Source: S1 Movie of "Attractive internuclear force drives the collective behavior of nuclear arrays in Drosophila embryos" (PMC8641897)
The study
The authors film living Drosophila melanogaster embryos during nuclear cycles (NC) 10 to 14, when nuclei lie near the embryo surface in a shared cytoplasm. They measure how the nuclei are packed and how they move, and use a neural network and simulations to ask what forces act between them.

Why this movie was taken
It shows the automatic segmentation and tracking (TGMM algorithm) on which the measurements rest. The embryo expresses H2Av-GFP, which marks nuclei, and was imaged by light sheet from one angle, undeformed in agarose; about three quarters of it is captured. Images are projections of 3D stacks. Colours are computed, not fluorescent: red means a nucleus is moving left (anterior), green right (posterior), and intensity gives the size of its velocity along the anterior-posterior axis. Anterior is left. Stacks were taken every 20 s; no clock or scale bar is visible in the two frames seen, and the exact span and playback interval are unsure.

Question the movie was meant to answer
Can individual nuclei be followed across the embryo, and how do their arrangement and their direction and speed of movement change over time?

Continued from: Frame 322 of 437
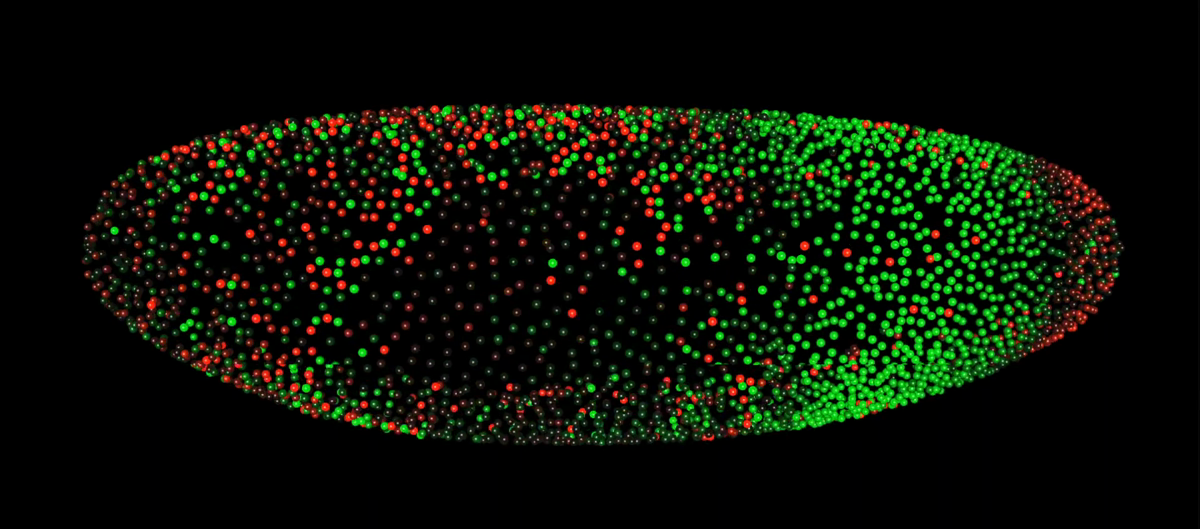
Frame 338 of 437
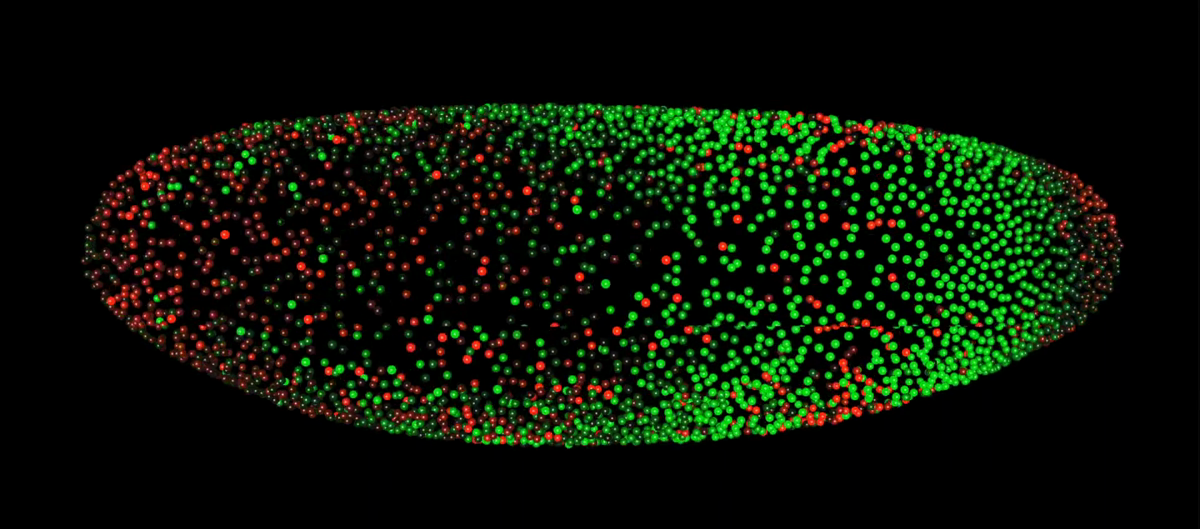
The division waves have met and the middle of the embryo has now divided, leaving two unequal streams moving toward opposite poles. Fast, opposing pairs crossed the mid-flank, then peaked in the middle of the former late-dividing margin while the opposite margin was already calming, so that margin lagged again, though only briefly. Now most mid-embryo pairs have slowed, as expected when anaphase ends.

The posteriorward stream has spread to about mid-embryo, while anterior daughters, nearly still after their own division, have begun a weaker anterior drift, strongest toward the pole. So the anterior stream was late rather than absent. Its start as the middle divides fits the idea that the last spindles push already divided neighbours outward; cortical flow could also contribute, and might explain the inequality.

Nuclei near the posterior pole are already losing speed, and the tip's opposing motion is weakening, so the outward push is probably being resisted there first.

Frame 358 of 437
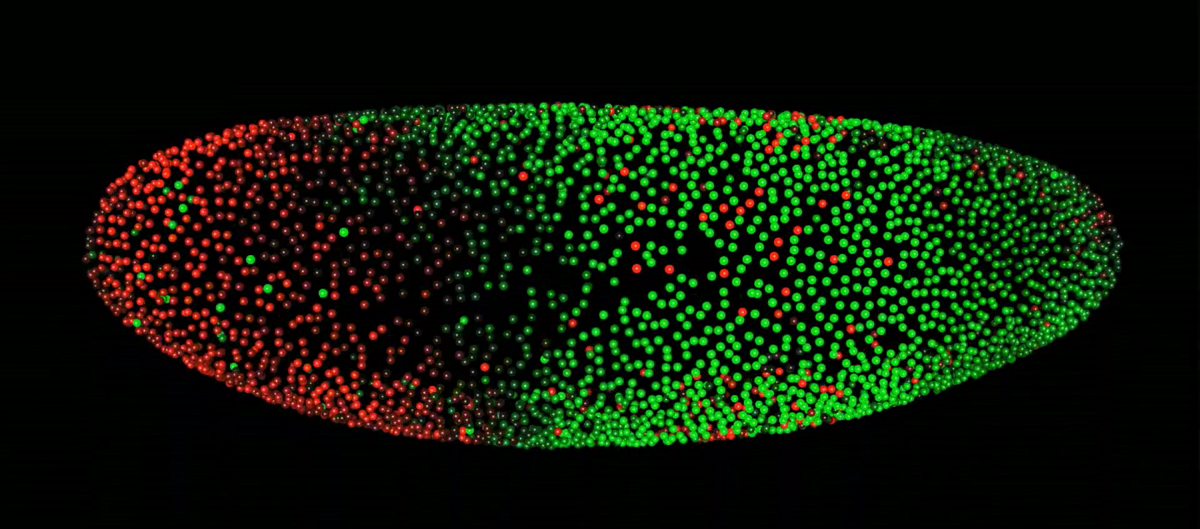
The nuclei have finished dividing across most of the embryo and now move as two opposing sheets, each toward its own pole. As the last mid-embryo pairs calm, anterior nuclei speed up together, beginning near the pole and spreading inward. The two streams remain unequal: the posterior one peaks at about 6-7 µm/min, roughly twice the anterior one, and reaches well past mid-embryo, so the slow divide lies further anterior than last round.

The anterior stream reaches deepest along the late-dividing margin. This fits late spindles pushing already divided neighbours outward, although continued acceleration after visible sister separation again suggests delayed force transmission or cortical flow.

Nuclei near the posterior pole slow first, while those behind mid-embryo stay fast, so nuclei are crowding into the posterior region. The tip's opposing motion largely gives way to weak posterior drift, so compression there is probably easing or shifting inward. Sparse patches in the posterior flank fill as scattered nuclei briefly appear to move anteriorly; without clear sister pairs, recovered detections and mislinked tracks are likelier than fresh division.

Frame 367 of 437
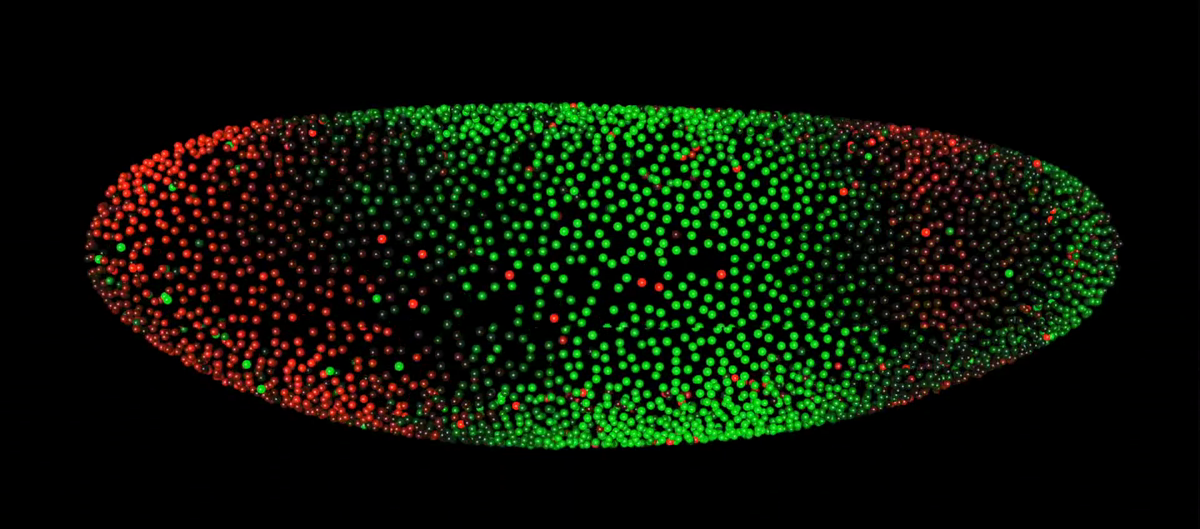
The array is starting its return leg in the posterior quarter, while the outward streams persist elsewhere. Nuclei there slow almost to rest, then turn anteriorly, first along the early-dividing margin and then across a band of flank. The still-late margin lags, again linking reversal to local mitotic timing.

Nuclei nearer the tip instead drift more strongly posteriorly. The crowded region therefore expands in both directions, as expected if compressed nuclei repel one another, probably through actin caps and microtubules; cortical flow could also diverge there. The returning band still meets the posteriorward stream in front of it, so compression is probably shifting inward.

That stream stays fast around mid-embryo, and its leading edge reaches further anteriorly. The anterior stream loses speed on its inner side while its pole stays fast, unlike last round, when slowing began at the pole. A uniform rebound from the poles cannot explain this; the expanding posterior stream may be shifting the balance point. Most isolated opposing nuclei in the posterior flank disappear without visible sister separation, supporting mislinked tracks.

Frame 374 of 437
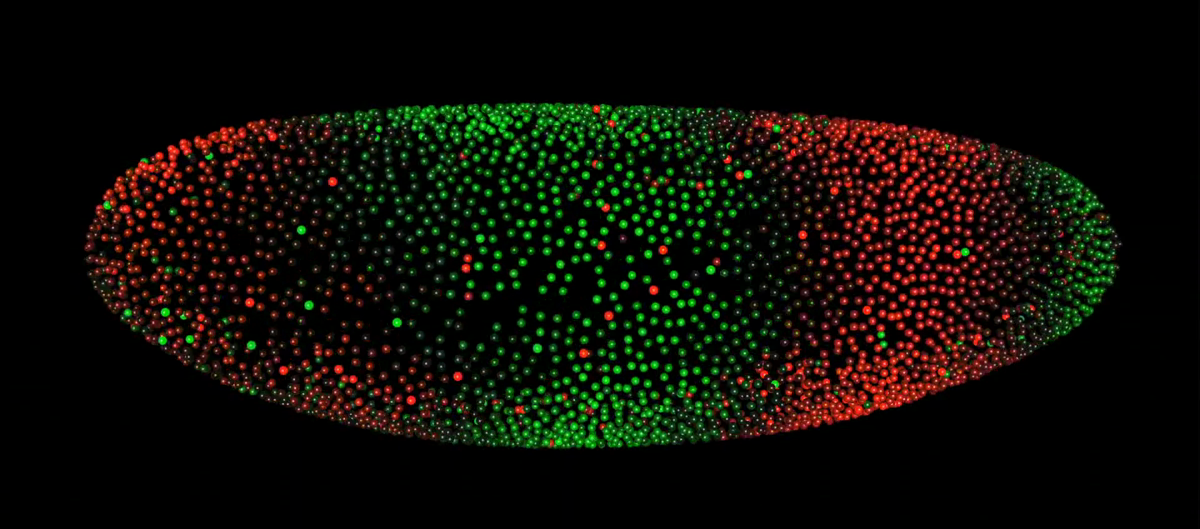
The posterior array is now recoiling strongly, and the reversal is spreading toward mid-embryo. Nuclei in the returning band speed up anteriorly, while those just ahead of it slow almost to rest and then turn, so the band advances by roughly a tenth of the embryo's length. The late-dividing margin has now turned too and soon moves as fast as the flank, so its lag was a short delay rather than a different response. Since speed grows without separating sisters, spindles cannot drive this. Probably compressed actin caps and microtubules push back on neighbours, so the reversal passes from nucleus to nucleus; an anteriorward cortical flow could look similar.

Nuclei at the tip still drift posteriorly, so the array stretches between tip and band while compression shifts inward to where the band meets the weakening posteriorward stream. Anterior nuclei are slowing, now including those at the pole, but have not reversed. The outward push is therefore fading everywhere, with recoil led by the posterior, which divided first.

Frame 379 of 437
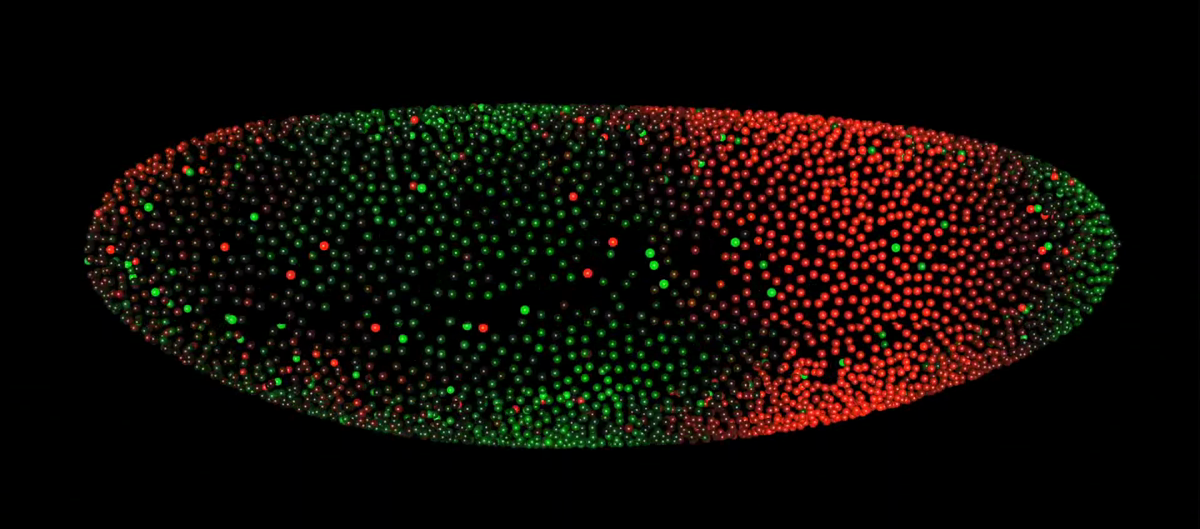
The recoil now dominates the posterior half and is pressing into mid-embryo. The returning band speeds up, and its leading edge advances by nearly another tenth of the embryo's length as nuclei ahead of it slow, stop and turn anteriorly. It runs furthest along the early-dividing margin, while the late-dividing margin keeps the strongest posteriorward remnant around mid-embryo, so mitotic timing still shapes the reversal.

The posteriorward stream weakens well ahead of the turning front, across the whole middle flank. A strictly nucleus-to-nucleus relay is therefore too simple: the outward push is probably fading broadly, while strained actin caps and microtubules, or cortical flow, pull or push the array back over many nuclei at once.

Anterior nuclei are almost still. Only the pole and the nearby early margin clearly keep drifting anteriorly, and weak posteriorward motion reaches further forward, possibly the start of their own return. Tip nuclei still drift posteriorly, so stretching there persists. The mid-flank remains sparse, awaiting refilling.

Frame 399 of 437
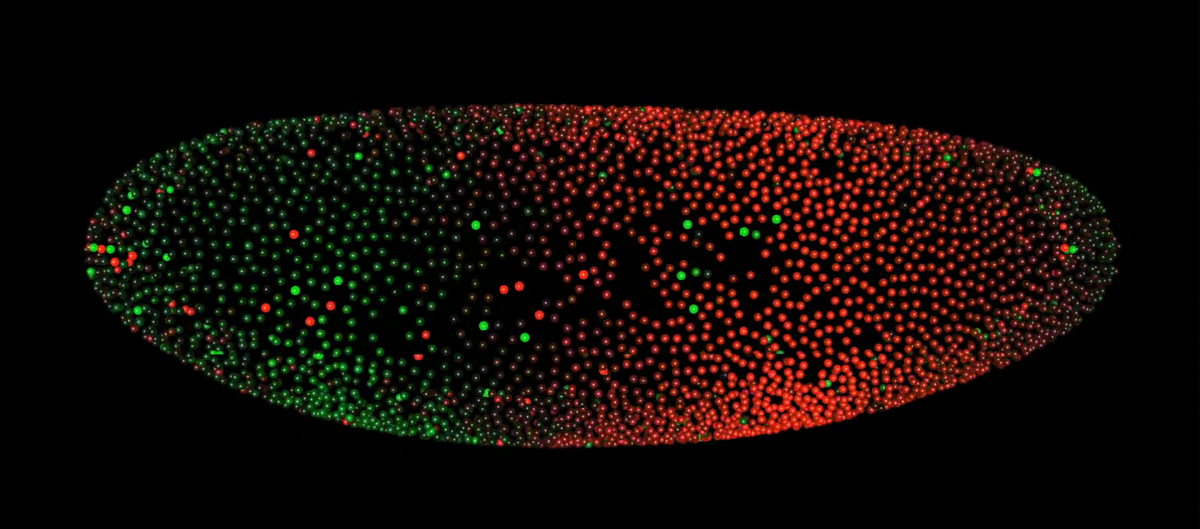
The nuclear array's recoil is now embryo-wide, with both sheets converging on a line anterior to the middle. The returning posterior sheet extends forward by roughly a fifth of the embryo's length, quickly at first and then more slowly. The late margin's posteriorward remnant slows, stops and turns anteriorly. Nuclei at the anterior pole and along the nearby early margin also flip to weak posteriorward drift, supporting the last note's suggestion that the anterior return was starting.

The sheets meet on the side where they parted, anterior to last round's meeting line, as expected if strained actin caps and microtubules pull nuclei back; a matching cortical flow remains possible. Late in the interval the posterior sheet begins losing speed, mainly toward its pole, while the late-dividing margin stays fast, so strain is probably running down where division came first. Tip nuclei become nearly still, so their stretching is easing.

The mid-flank partly refills, but gaps persist inside the moving sheet, favouring locally missing or undetected nuclei there.

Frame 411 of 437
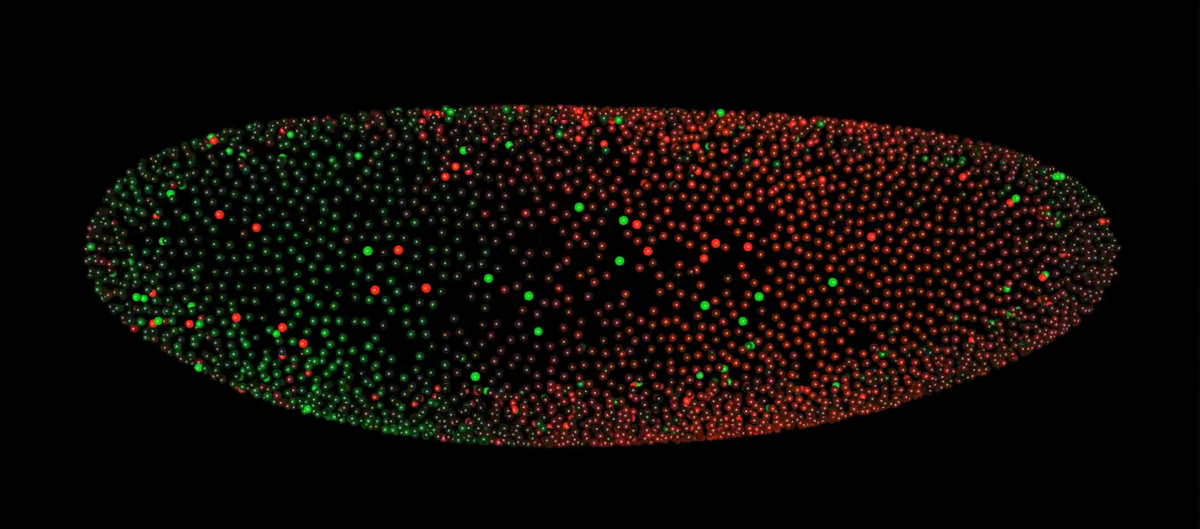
The return flow is running down: the posterior sheet loses much of its speed while its nuclei keep moving anteriorly. Slowing is broad across the flank, and the late-dividing margin, fastest at the start, loses its lead and by the end is no faster than its neighbours. The staggering set by mitotic timing is therefore fading as regions approach rest together.

No separating sister pairs appear, so the array is still between divisions. As last round, fading speed fits strained actin caps and microtubules relaxing against viscous cytoplasm, although a dying cortical flow would look similar.

The anterior sheet keeps drifting weakly posteriorly, strongest along its late-dividing margin, and is slowing too, though by a somewhat smaller fraction. The two sheets are thus becoming more equal in speed, and their meeting line barely shifts. Gaps in the posterior flank shrink as nuclei there become more evenly spaced, but mid-embryo is still sparse, so repacking is incomplete or some nuclei remain undetected. Isolated fast opposing nuclei are probably tracking errors.

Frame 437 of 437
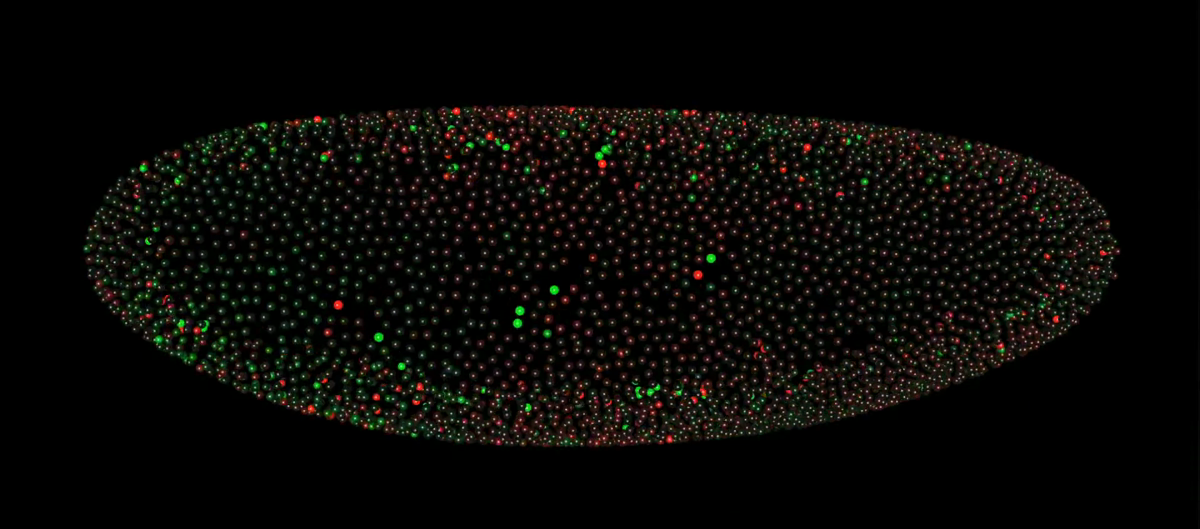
The nuclear array has finished recoiling and settled into interphase. The posterior sheet stops from its pole inward: nuclei there come almost to rest first, while mid-embryo nuclei keep a weak anterior drift longest. The anterior sheet's posteriorward drift also fades, lasting longest along its late-dividing margin, so nuclei that divided late again stop late. Spacing evens as speed falls, and no sister pairs separate. This full out-and-back cycle, like the earlier ones, again fits strained actin caps and microtubules relaxing in viscous cytoplasm, although a decaying cortical flow remains possible.

The last flank gaps fill mainly after the flow has nearly died, while detected nuclei rise without division, so recovered detections, or nuclei returning to the surface, are likelier there than transport; local sideways repacking could contribute. Isolated fast nuclei beside these gaps fit tracks mislinked across missing neighbours.

The array is probably now in NC14, so filming began in NC11. If the embryo is about 490 µm long, the flank holds about 27 nuclei per 1000 µm², matching the 26.5 ± 1.8 measured in control embryos after the last synchronous mitosis (PMC5374399). Earlier interphases held about 16, 9 and 4.

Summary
The early fly embryo's nuclei share one cytoplasm, so a local division wave can move the whole array. Times are frame numbers, which are unevenly spaced. The clock on the matching speed plots puts the three divisions at about 97-99, 109-111.5 and 127-130 min after egg deposition, about 12 and 18 min apart. That clock advances 12.6 s per time point rather than the stated 20 s, so it may be rescaled.

Nuclei divide between frames 21 and 31, starting anteriorly and then near the posterior pole; they spread, reverse and settle by about 75. In the next round (about 94-133), division waves sweep in from both poles. Daughters move poleward as two sheets, slow by 145, recoil by 155-176 and settle by 232. The third round starts posteriorly by 275, reaches the anterior by 312 and crosses the middle by 338. Its sheets part further anteriorly; recoil starts posteriorly by 367, becomes embryo-wide by 399 and ends by 437. The density of the final, even array fits NC14, so filming probably began in NC11.

Spindles probably push daughters outward, and strained actin caps and microtubules probably restore spacing. Cortical flow remains an alternative, since none of these structures is labelled.

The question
The movie answers this partly. Tracking works well enough to show collective motion: neighbouring nuclei share direction and speed, and separating sisters mark division fronts (frames 21-31, 94-130 and 275-338). Movement alternates between near rest, rapid sister separation, poleward streaming and return, as frames 145, 312, 367 and 437 show. Collective speeds in the plots reach about 7-8 µm/min. The array becomes denser with each round, uneven during flow and regular at rest (compare frames 1, 145 and 437).

Following every individual nucleus is not demonstrated. Identities and lineages are not displayed, isolated fast nuclei suggest mislinks, and counts that rise without division (frames 45-61 and 411-437) show missed detections. Curved margins are crowded by projection, colour saturates at high speed, and some frames join two time points. Forces are not measured.

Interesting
1. Regions that divide late tend to stop or turn late, in both later rounds (frames 133-155 and 322-379). Local mitotic timing may set local mechanics. The lag is short, and joined frames exaggerate it, but it also appears over successive time points. I am fairly confident of the pattern, less of its cause. Image a Cdk1 sensor with nuclei, then shift timing with a temperature step across the embryo.

2. A pulse of posteriorward movement travels from the posterior end to mid-embryo before the third division (frames 243-260), two to three minutes ahead of sister separation. A brief posteriorward revival also precedes the first division (frames 14-17). It may be a mechanical sign of mitotic entry, but one embryo is weak evidence. Image a Cdk1 sensor, myosin and yolk tracers in several embryos, and inhibit Rho kinase.

3. Nuclei at the posterior tip move against the poleward stream: on one side only in the second round (frames 123-145), on both sides in the third (312-338), then posteriorly. The pole may resist compression or have its own turning flow; pole cells or an oblique view might contribute. The motion is clear, the mechanism a guess. Image the tip end-on with actin and membrane markers, and compare *oskar* mutants, which lack pole cells (and also abdominal patterning).

